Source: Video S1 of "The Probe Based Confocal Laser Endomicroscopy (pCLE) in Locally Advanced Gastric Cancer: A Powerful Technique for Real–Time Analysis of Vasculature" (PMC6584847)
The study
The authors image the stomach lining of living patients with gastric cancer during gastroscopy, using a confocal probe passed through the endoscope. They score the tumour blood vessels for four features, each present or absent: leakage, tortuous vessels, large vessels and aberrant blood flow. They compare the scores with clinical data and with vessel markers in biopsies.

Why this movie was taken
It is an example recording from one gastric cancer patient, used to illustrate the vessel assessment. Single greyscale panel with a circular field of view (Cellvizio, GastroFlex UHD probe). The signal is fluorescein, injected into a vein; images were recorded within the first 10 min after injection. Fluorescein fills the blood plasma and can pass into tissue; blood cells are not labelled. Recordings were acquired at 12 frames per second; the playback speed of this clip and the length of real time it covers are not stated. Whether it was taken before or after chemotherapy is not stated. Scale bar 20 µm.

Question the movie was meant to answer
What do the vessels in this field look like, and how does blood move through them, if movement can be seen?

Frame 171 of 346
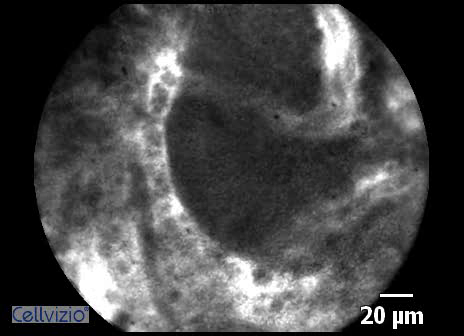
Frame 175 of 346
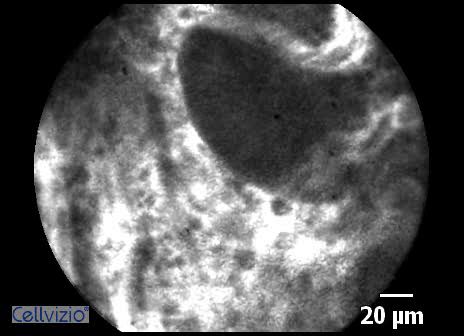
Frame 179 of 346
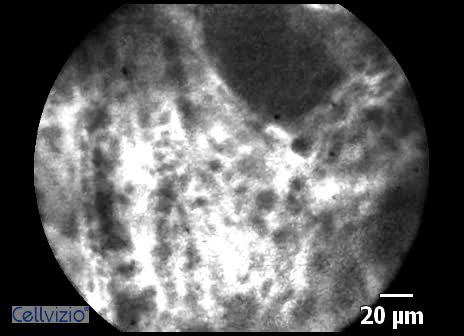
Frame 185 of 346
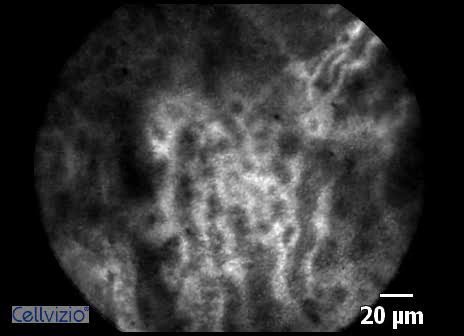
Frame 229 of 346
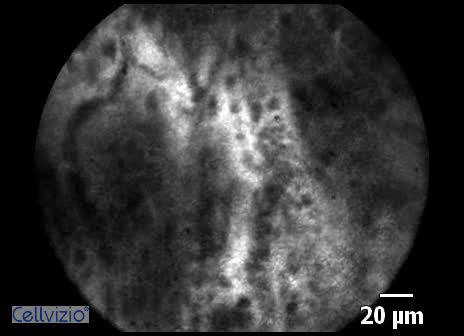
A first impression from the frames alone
Blood cells look like tightly stacked cross-bars in some channels and round beads in others; scan distortion may encode flow direction and speed. Seen: in frames 197 and 207, parts of the parallel channels hold near-round dark profiles, while other stretches look like ladders of thin, closely spaced bars lying across the channel. The broad channel at frame 236 also has transverse bars. Earlier notes show that these contents are replaced between distinct pictures. Established: the probe scans line by line, so a moving object is compressed or stretched along the slow scan axis according to its direction and speed. Inference: barred stretches may carry blood against the scan and rounder or longer profiles may move with it or more slowly, so neighbouring vessels could differ in velocity or run in opposite directions. Direction may then be readable from single pictures although no cell can be tracked. Alternatives are rouleaux, red cells seen edge-on, or tissue sliding, although sliding should distort embedded neighbours equally.

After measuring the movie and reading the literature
Cross-bars mark changing contents; beads stay put
In one stomach-cancer recording, three cross-barred channels have contents that change from picture to picture while the round beads in the one bead-filled channel followed between them are the same stationary objects, so bars against beads cannot be read as two blood speeds, and whether the line-by-line scan flattens the moving contents could not be shown.

Cross-bars and round beads are both visible, but the proposed reading, that scan distortion shows blood speed or direction in neighbouring vessels, is not demonstrated. The tests it needs most, turning the probe by 180 degrees or line scans along a vessel, cannot be run on this file.

What differs between the channels is persistence. Each picture is stored twice, so only odd frames are new. After registering the tissue and straightening the channels, about four round profiles in the single bead-filled channel followed remain the same objects through nine distinct pictures; 16 of 16 correlations are 0.92-0.97, falling to about zero when mismatched. In three of three barred channels, all 18 picture-to-picture correlations are 0.17-0.53, while 27 of 28 strips of ordinary tissue average 0.53 or more; one strip is as low as the barred channels. The simplest reading is that the barred channels carry blood renewed between pictures, and that these beads are stationary cells. The identities are inferred, since blood cells are unlabelled. Beads in other channels were not followed.

The physical premise holds for tissue in this movie. Across 138 picture steps, vertical stretch follows vertical tissue speed (r=0.76) and shear follows sideways speed (r=0.53), with four of four control pairings flat. The slow scan thus runs down the displayed image at about 2-3 mm/s, and blood moving upward should look flattened. The second movie gave the same sign, but its intervals touch zero (n=31).

Whether the blood is flattened by the scan remains open. The changing signal in the barred channels is shorter along than across (0.79, 0.76, 0.81), which at first seemed specific, but 7 of 46 placebo strips are as flat. Bar spacing and contrast overlap walls and stroma, raw autocorrelation shows no flattening, and no train of cells could be tracked. Edge-on or stacked red cells would look the same. Nothing found supports opposite flow in neighbouring vessels.

The paper presents the clip as normal flow, angiogenic score 2; its six figures and the passages read do not treat scan distortion. The principle is published: RVDM reads velocity and direction from distorted red cells in single frames, and a line-scan study warns that cell orientation confounds size. 

Verdict: bars are visible but weak; the beads followed are not flowing blood at a different speed; scan distortion is shown for tissue only; flow direction is undetermined; the idea is already known.

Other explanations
1) Bars are mainly scan compression of blood moving against the scan (upward): about 20%. For: the main movie's scan direction and speed make it possible; flattening to about 0.8 would need roughly 0.5-0.8 mm/s (inference). Against: 7 of 46 placebos are as flat; edge-on cells look the same; reversal of the probe cannot be run here.
2) Edge-on or stacked (rouleaux) red cells alone: about 50%. For: needs no special flow direction. Against: not tested, no barred channel lying along the fast axis was found.
3) Beads are slower or with-scan blood: under 5% for this channel. Against: the same profiles stay through 9 distinct pictures. Other bead-filled channels were not followed.
4) Neighbours flow in opposite directions: about 5%. No lengthened moving profiles were found and 3 of 3 barred channels lean the same way, but the lean itself is not significant.
5) Bars are texture noise, compression or focus change in dark lumens: about 25%. For: spacing, contrast and flattening overlap controls. Against: visible by eye inside lumens in many pictures, and replacement is far stronger than in 27 of 28 placebos.

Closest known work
Nearest: PMC6048163 (opened, passages). RVDM states that red-cell images elongate or shrink with scan speed, blood speed and angle, and reads velocity and direction from single frames. Same principle; differs in mouse ear, two-photon, slow scans.
PMC6610068 (opened, passages): line scans; apparent red-cell size larger with the scan, smaller against it; size alone cannot give speed because true size depends on orientation and vessel size.
PMC5575283 (opened, passages): same group, gastric and rectal pCLE, flow scored by eye.
PMC3263616 (opened, passages): pCLE angiogenesis review, single red cells visible; no scan-distortion velocity in the passages.
PMC12671177 (not opened, search hit): rolling-shutter effect in confocal endomicroscopy stitching.
From memory, unverified: Savoire and colleagues 2004, velocity from a single fibre-confocal image; not found by search.
Left as new: only the retrospective reading of scan direction from tissue motion in this one clinical clip, and the finding that bars and beads here differ in persistence.

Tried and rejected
Bar spacing as a speed readout: overlaps walls and stroma. Flattening of the changing signal as a direction readout: first looked specific, but 7 of 46 placebos were as flat. Gradient anisotropy: inconsistent, left channel 0.53-1.62; right and broad mostly 1.1-1.6 (one broad 0.85); controls 0.38-1.07. Raw autocorrelation: dominated by walls; left 1.51 and broad 1.00 show no flattening, several values undefined including gland-noise and most bead-field readings. Long-lag tracking of cell trains: no peak. Scan calibration in Video S2: not established. First spacing script failed and was rerun.

